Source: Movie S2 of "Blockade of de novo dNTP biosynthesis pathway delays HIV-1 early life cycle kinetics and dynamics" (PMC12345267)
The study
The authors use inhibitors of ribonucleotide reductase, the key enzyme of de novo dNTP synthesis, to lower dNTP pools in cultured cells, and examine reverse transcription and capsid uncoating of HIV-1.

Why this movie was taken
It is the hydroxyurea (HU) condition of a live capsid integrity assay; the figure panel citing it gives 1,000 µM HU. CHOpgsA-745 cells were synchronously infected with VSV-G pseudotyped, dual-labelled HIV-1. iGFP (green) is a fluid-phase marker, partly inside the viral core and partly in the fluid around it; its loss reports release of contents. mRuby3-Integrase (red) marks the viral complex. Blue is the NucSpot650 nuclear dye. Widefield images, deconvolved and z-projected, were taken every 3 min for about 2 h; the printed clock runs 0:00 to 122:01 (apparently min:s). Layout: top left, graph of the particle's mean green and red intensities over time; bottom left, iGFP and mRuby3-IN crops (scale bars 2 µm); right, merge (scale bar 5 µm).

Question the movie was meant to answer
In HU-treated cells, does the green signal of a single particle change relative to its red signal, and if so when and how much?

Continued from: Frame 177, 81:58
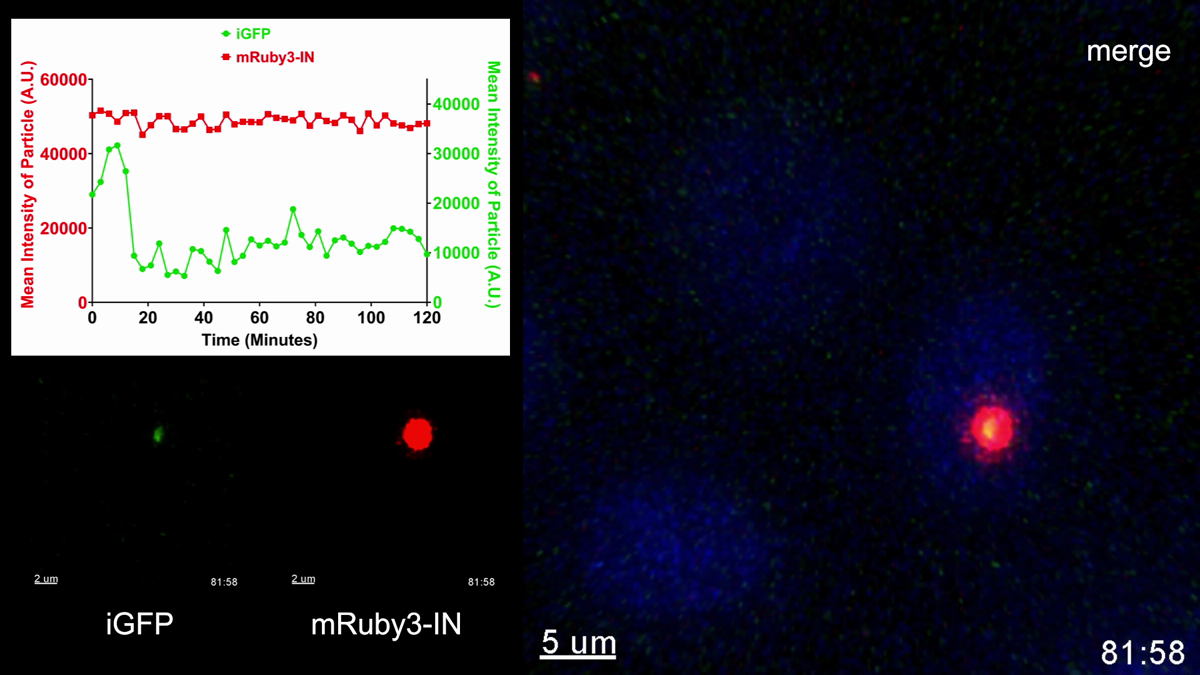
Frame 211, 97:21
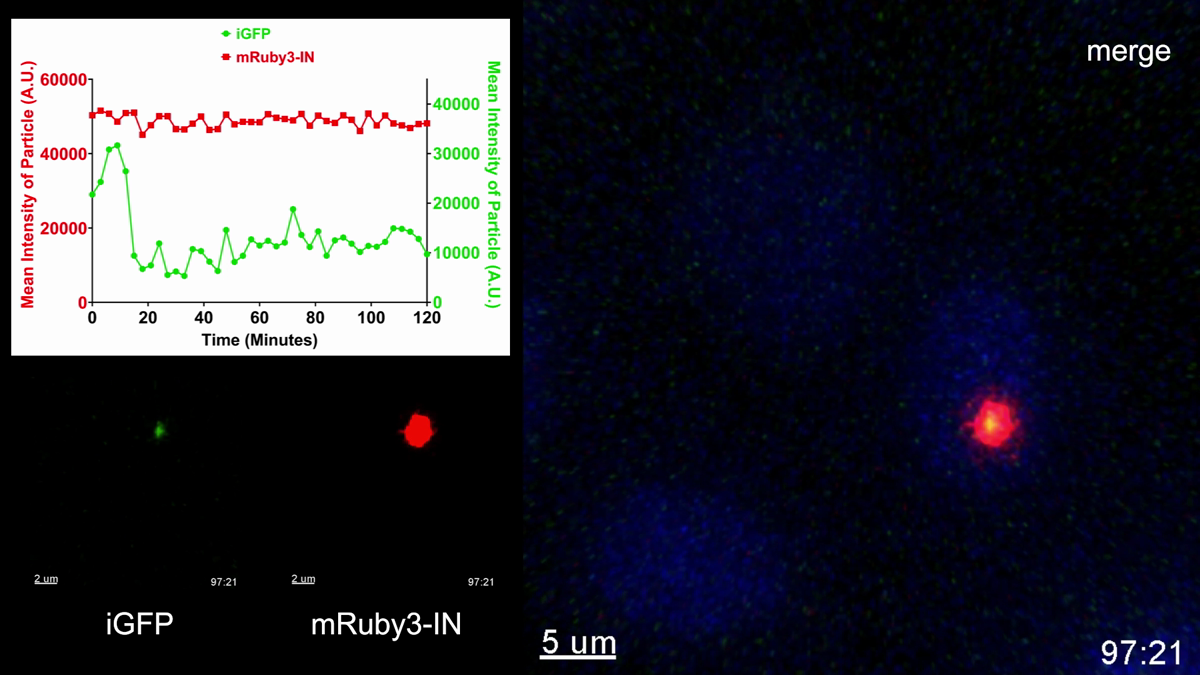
The core keeps its remaining iGFP through another fifteen minutes, about 83 minutes after the abrupt loss, and still shows no second release step. GFP freed by a ruptured capsid would diffuse away within one 3 min interval, yet a small focus stays inside the integrase complex at every time point. On the graph iGFP dips to about 9,500 near 84 min, recovers to 12,500-13,000 by 90 min, then eases to about 10,000 near 96 min. mRuby3-IN also dips then, to about 46,000, so part of that last decline is probably focus or detection.

A closed or nearly closed capsid remains the best reading, consistent with reverse transcription stalled by scarce dNTPs, which this movie does not measure. Another possibility is that the spot contains more than one virion and only some fused, leaving iGFP in an unfused partner.

The complex hardly moves relative to its nucleus, so it still seems held there, at unknown depth.

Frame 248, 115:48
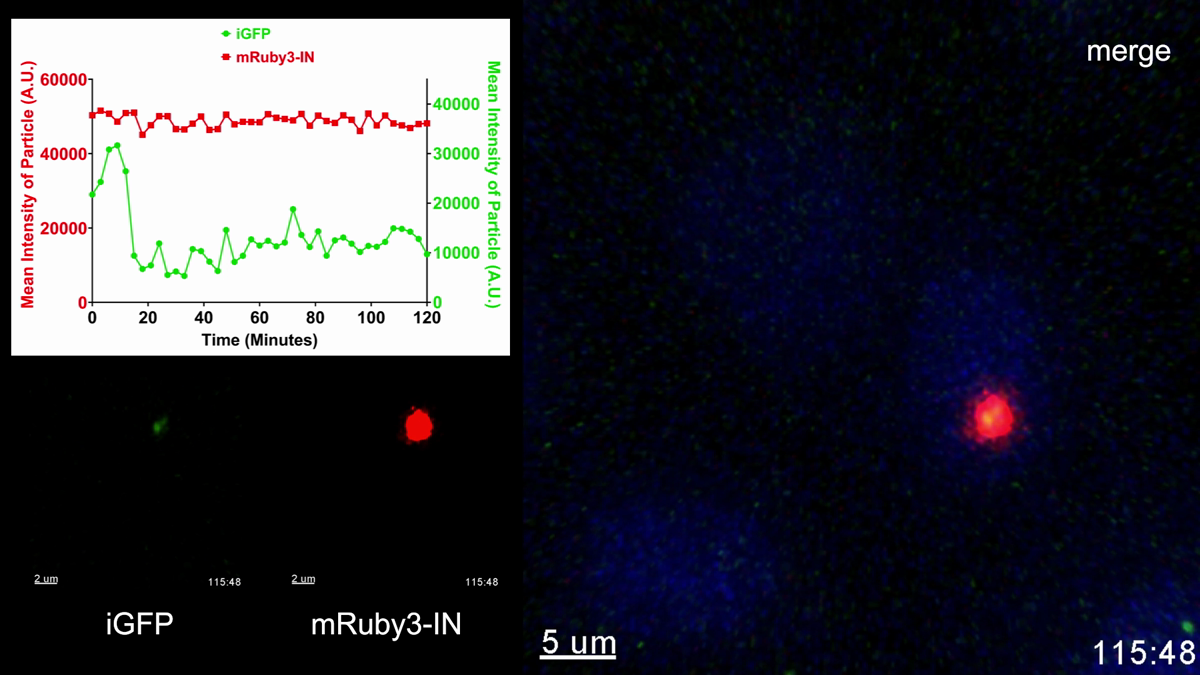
The complex still holds its remaining iGFP about 100 minutes after the main loss, with no second release step, so a capsid closed enough to retain protein remains the best reading. A small iGFP focus stays within the integrase complex at every time point. On the graph iGFP climbs from about 11,500 near 99 min to 15,000 at 108-111 min, then eases to about 13,000 near 117 min, while mRuby3-IN varies between roughly 47,000 and 51,000. The focus does not follow that climb; it brightens briefly at 106:34 and otherwise stays level. These swings are not release or refilling.

The focus looks dimmer and more diffuse at 115:48, but equally dim time points have come and gone before. The last plotted point, about 10,000 at 120 min, is also within the earlier range, so a late leak is not established.

The nucleus slides by about a micrometre and the complex follows only part of the way, staying within its outline. Long retention is compatible with dNTP scarcity delaying uncoating, but one particle, possibly including an unfused virion, cannot show that hydroxyurea causes it.

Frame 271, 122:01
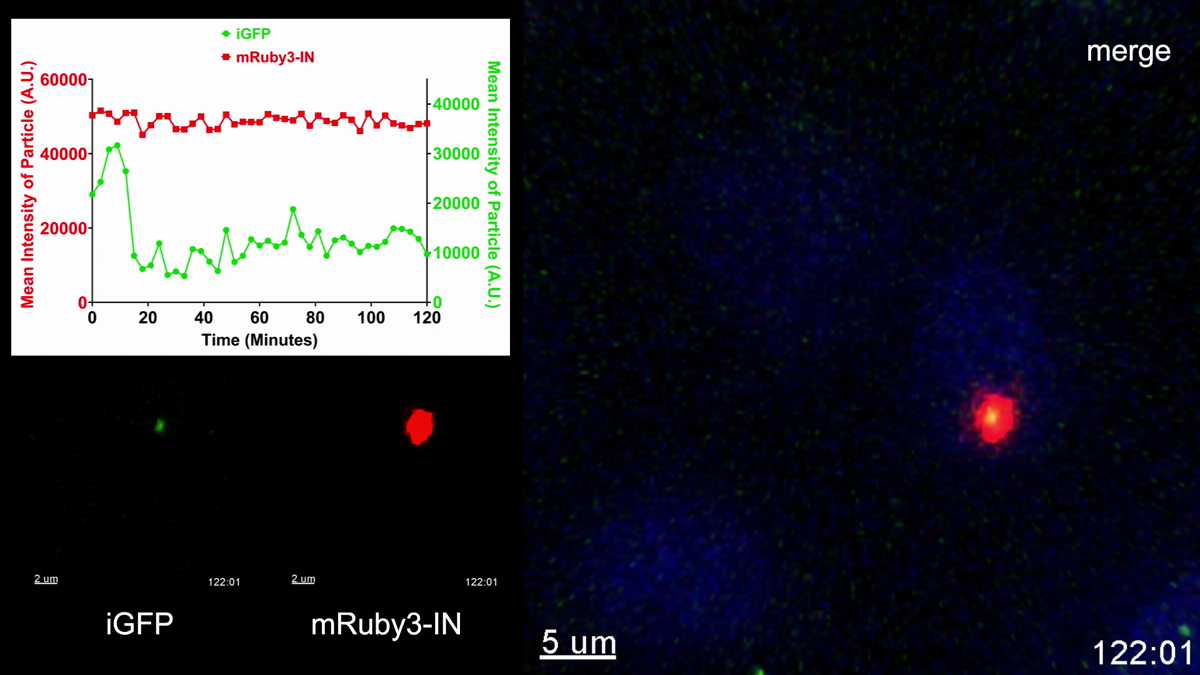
The complex ends the two hours still holding its remaining iGFP, about 108 minutes after the loss began, so this particle never shows a second release step. A compact iGFP focus stays within the integrase complex and looks sharper at 118:52 and after than at 115:48, which weakens any reading of that diffuse time point as a late leak. The graph instead falls from about 13,000 to 10,000 at 120 min, a swing seen before, with mean mRuby3-IN near 48,000.

Overall, iGFP falls from its peak at 8 to 11 min to about one third by 30 min, mostly between 11:15 and 17:24, and then stays level to the end, slightly over half its starting brightness in the frames. Mean mRuby3-IN varies only modestly, but its spot, about 1.9 µm wide before the loss, is still about 3 µm wide. Fusion followed by a capsid that stays closed remains the best explanation; acid quenching, incompletely cleaved Gag-iGFP or unfused companion virions are not excluded. Starved reverse transcription could account for the persistence, but DNA synthesis was not measured here. The complex now projects well inside the nuclear outline, mainly because the nucleus slid across it, without demonstrated entry.

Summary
VSV-G normally carries HIV-1 into endosomes, where acid triggers fusion. Fusion frees the iGFP around the capsid, while trapped iGFP is thought to escape only when the capsid loses integrity. Integrase marks the complex throughout.

The complex began beside a nucleus with both labels. Its iGFP brightened by about 70% by 8:10, then fell to about half its peak by 17:24 and a third by 29:42. I read this as probable fusion. A small iGFP focus then persisted within the mRuby3-IN complex until 122:01 with no second lasting loss and no real recovery. The graph wavered between about 5,300 and 19,000, swings the focus does not show. Mean mRuby3-IN stayed near 45,000-51,000, but its spot widened abruptly at 14:19 and never regained its earlier size.

The simplest account is that a capsid stayed closed enough to trap protein for about 108 minutes. Hydroxyurea may contribute: starved reverse transcriptase would make little of the DNA thought to help rupture the capsid. The movie measures neither dNTPs nor DNA synthesis. Acid quenching, incompletely cleaved Gag-iGFP, background or unfused companion virions remain possible.

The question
Yes, iGFP changes relative to mRuby3-IN. After an early rise (0:00 to 8:10), it falls between 11:15 and about 30 min, most of it by 17:24, and stays near one third of its peak. The graph shows a sharper drop, from about 32,000 to 9,500 at 15 min and 5,300 at 33 min, and a later partial recovery to about 10,000-15,000. If it averages over the mRuby3-IN area, the widening and later shrinking of that spot would produce part of both. The 11:15, 14:19, 17:24 and 29:42 frames show the fall; 32:46, 81:58 and 122:01 show the retained focus.

The movie only partly answers what the change means. One loss with a lasting remainder favours fusion without full capsid opening, but neither step is independently marked. In the companion untreated movie a bright double-labelled complex also loses most iGFP early, and the complex seen near the end is almost iGFP-free, but it cannot be followed continuously. In the dNTP-addition movie, retained iGFP holds for two hours and is largely gone by about 190 min. Both fit delayed opening under hydroxyurea. However, about 7% of permeabilised cores stayed closed without any such drug in other work (PMC10832047), so single particles cannot prove it.

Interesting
1. iGFP brightens before the loss. GFP may be leaving an acidic environment, but the mRuby3-IN spot narrows at the same time, so better focus could contribute. Low confidence. Test: add a pH-sensitive/pH-stable reporter pair and neutralise endosomes briefly with ammonium chloride; signal that was only quenched should return.

2. The mRuby3-IN spot widens from about 1.9 to 3.2 µm as iGFP falls, reaches about 4 µm, and ends near 3 µm, while the iGFP focus does not widen. Other labelled virions may have joined the complex, or the red signal may be saturated. The widening is clear; its cause is uncertain. Test: image in 3D at lower exposure, count virions per spot, and report total as well as mean intensity.

3. The nucleus slides several micrometres across the complex, which itself moves far less after the loss and ends well inside the nuclear outline in projection. It may be anchored near the centrosome, in a perinuclear endosome or at the envelope. The movement is clear; the anchor and depth are unknown. Test: label pores, endosomes and centrosome in 3D, and depolymerise microtubules.

